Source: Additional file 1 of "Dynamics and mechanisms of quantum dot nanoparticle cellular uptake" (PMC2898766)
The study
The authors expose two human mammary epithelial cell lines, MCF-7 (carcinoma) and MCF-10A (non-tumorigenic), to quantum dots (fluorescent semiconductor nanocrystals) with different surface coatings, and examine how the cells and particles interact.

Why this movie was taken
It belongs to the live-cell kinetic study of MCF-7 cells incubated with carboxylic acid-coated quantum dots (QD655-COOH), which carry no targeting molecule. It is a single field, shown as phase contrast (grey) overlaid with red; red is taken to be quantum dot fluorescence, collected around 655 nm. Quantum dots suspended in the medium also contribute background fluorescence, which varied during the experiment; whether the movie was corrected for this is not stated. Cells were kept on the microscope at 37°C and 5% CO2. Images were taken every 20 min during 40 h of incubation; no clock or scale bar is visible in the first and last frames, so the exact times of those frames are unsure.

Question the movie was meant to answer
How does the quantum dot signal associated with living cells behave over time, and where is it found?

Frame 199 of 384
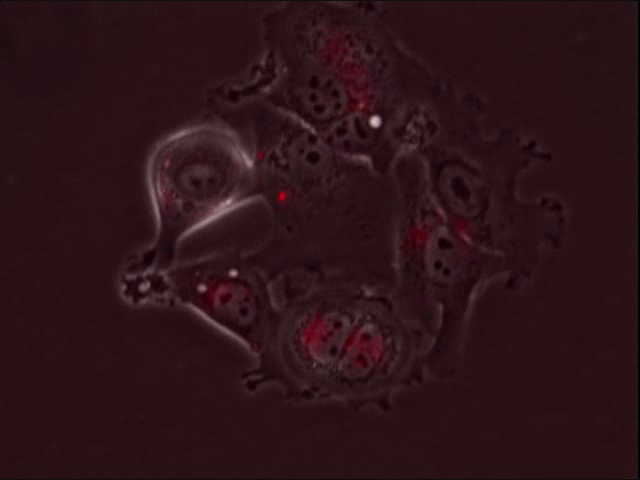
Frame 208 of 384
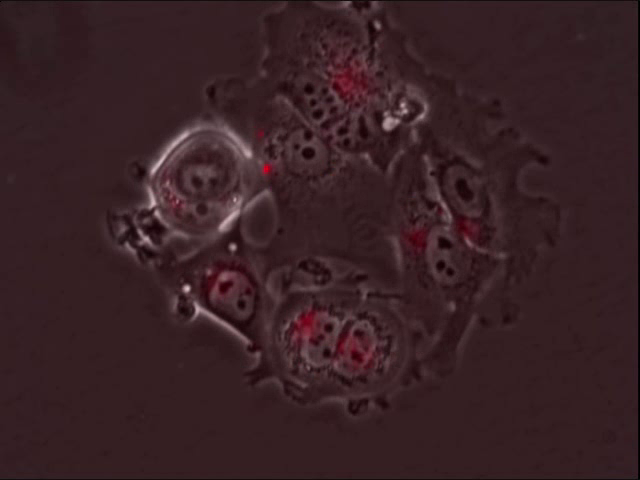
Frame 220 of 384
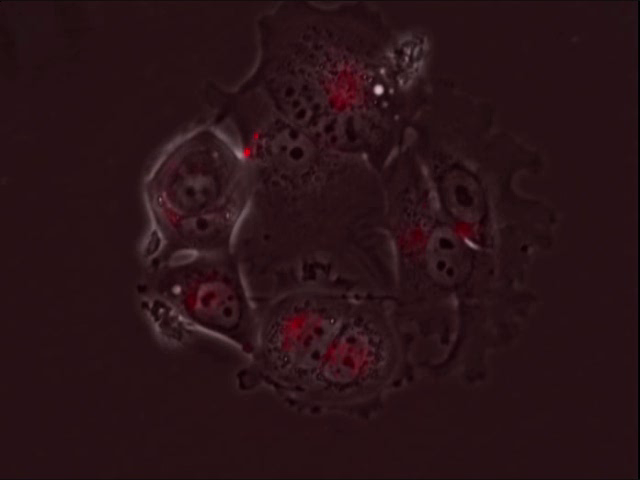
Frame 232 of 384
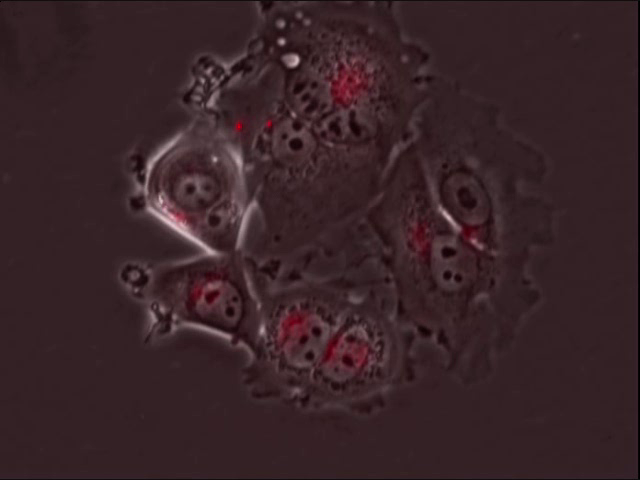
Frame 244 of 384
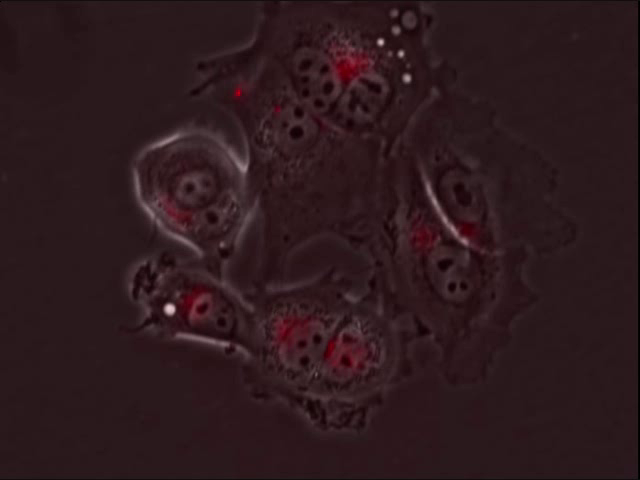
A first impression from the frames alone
Post-mitotic sisters appear to fuse, pool their quantum dot clusters, and re-enter mitosis as one cell. Seen: a bright border between the sisters is lost by about frame 196, their two clusters become one compact cluster by frame 208, and two nuclei stay side by side facing it to frame 294. Both nuclear outlines then disappear in a single sphere by frame 305, which splits by frame 327. The sisters had fully separated, with a wide cell-free gap between them at frames 28-58, so this is not simply a furrow that never closed. Inference: late fusion of separated sisters, possibly through a persistent thin bridge, pooled endosomes from two cells and did not stop the next mitosis. One cell overlapping another remains possible.

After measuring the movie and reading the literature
Divided breast cancer cells rejoin, then divide again
In one of four sister pairs in this film, daughter cells that had moved well apart appear to merge into one two-nucleus cell about 19 hours after division; their nanoparticle clusters become one, and the merged cell later rounds up once and cleaves into three lobes.

What is missing comes first: there is no membrane, cytosol, DNA or centrosome marker and no untreated control, so fusion here is inferred from phase contrast and red signal, in one of four sister pairs. One pair stayed apart and two cannot be decided.

The film holds 128 images, each shown for three frames, about 42 h. The uppermost cell rounds at frame 13 and divides at 19. Its daughters move apart, but a thread at 25-28, then a stalk at one corner until about 85, still connects or touches them. After about 94 no stalk can be followed. From about 91 a bright border lies between them.

Between 187 and 193, about 19 h after division, that border goes and the upper nucleus moves against the lower. A neighbouring border in the same images remains. The two red clusters run together: two blobs to 196, one from 199 to 301, with no clear step in total red relative to the lower cell. Two nuclei stay side by side until 298 and are lost by the same image, 301; by 304 there is one sphere. It cleaves into three lobes at 325, and the small third lobe is taken up by one daughter by about 373.

Some measurements are weak or contrary. The border score is low at 145, when a border is visible, and high at 202, when it is gone. The sphere has about 1.5, not 2, times the mother's volume, and another, partly hidden mitotic cell is nearly as large. In the lower pair, which may or may not be fused, two clusters persist.

I still judge that this pair became one cell (about 0.88). Overlap or engulfment poorly explains one cluster for 11 h, then joint loss of both nuclei and one sphere. Whether a leftover bridge widened or separated cells fused anew is close to open, and the cause is untested.

The paper does not mention this, although its Figure 3A stills show the border at 20 h, one cluster at 25 h and the sphere at 35 h. The biology is known: chrysotile-treated cells do the same, including refusion after hours and three-way divisions returning to two cells, and untreated MCF-7 cells fuse at about 0.4%, mostly dividing multipolarly afterwards. What is left is one clear example in which the particles' clusters merge with the cells.

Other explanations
1. Overlap without fusion: about 0.07. For: the upper nucleus moves onto the lower sister at 190-193. Against: one cluster for about 11 h, one outline, joint loss of both nuclei, one sphere.
2. Engulfment of one sister: about 0.04. Against: no halo or vacuole round either nucleus. In the left-hand cell, two nuclei lie close together but only one divides at 286-298.
3. Mistracking: about 0.01. Two nuclei to 298, only one cell at 304.
4. A furrow that never closed: only in the weak sense of a remaining stalk; a wide gap is seen at 28-58.
5. Fully separated sisters fusing anew: about 0.4 of the fusion cases; no bridge can be followed once the cells abut.
6. Induced by quantum dots or imaging light: cannot be tested here. Untreated MCF-7 cells do fuse at a low rate.

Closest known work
PMC4891019 (opened at passages) is nearest: phase-contrast time-lapse of chrysotile-treated RPE-1 and LC-HK2 cells. Bridged daughters fuse back after 4-16 h; some seem separated, approach and then fuse; the products undergo multipolar mitosis, and three-way divisions fuse to two cells. Same sequence as here. Differs: fibres as cause, other cell lines, somewhat shorter delay, no pooled cargo.
PMC6721694 (opened): same cell line. In untreated MCF-7, cell-pair fusion about 0.4% and cytokinesis failure about 0.4%; 90.9% of the fused control cells divide multipolarly. Differs: heat-stress study, pairs not stated to be sisters in the passages read, no cargo.
PMC5432067 (opened at passages) cites Rengstl 2013 for re-fusion of tethered sisters; PMC3870723 itself could not be opened.
PMC5355243 (abstract only): binucleate intermediates under asbestos.
What is left as new: only the merging of particle-loaded lysosome clusters after sister fusion, not found with one search aimed at it.

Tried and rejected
Sphere script locked onto inner rings, replaced by a circle fit. Two-means cluster distance thrown off by extracellular specks, replaced by blobs. Border score is unreliable: low at 145 with a border present, high at 202 with none. Lower pair as a second fusion: the bright line at 124-172 fades by about 184 but a dark line stays and two main red clusters persist to the end, so undecided. If that pair is fused, clusters do not always pool, which counts against a general pooling claim. A dark line also lies between the nuclei of the merged upper cell at 240-294, so the line does not settle it. Left-hand cell as fusion before 286: rejected, only one nucleus divides; the borders between its daughters grow faint after about 334 and are undecided. Following the stalk from 85 to 127: lost after about 94.

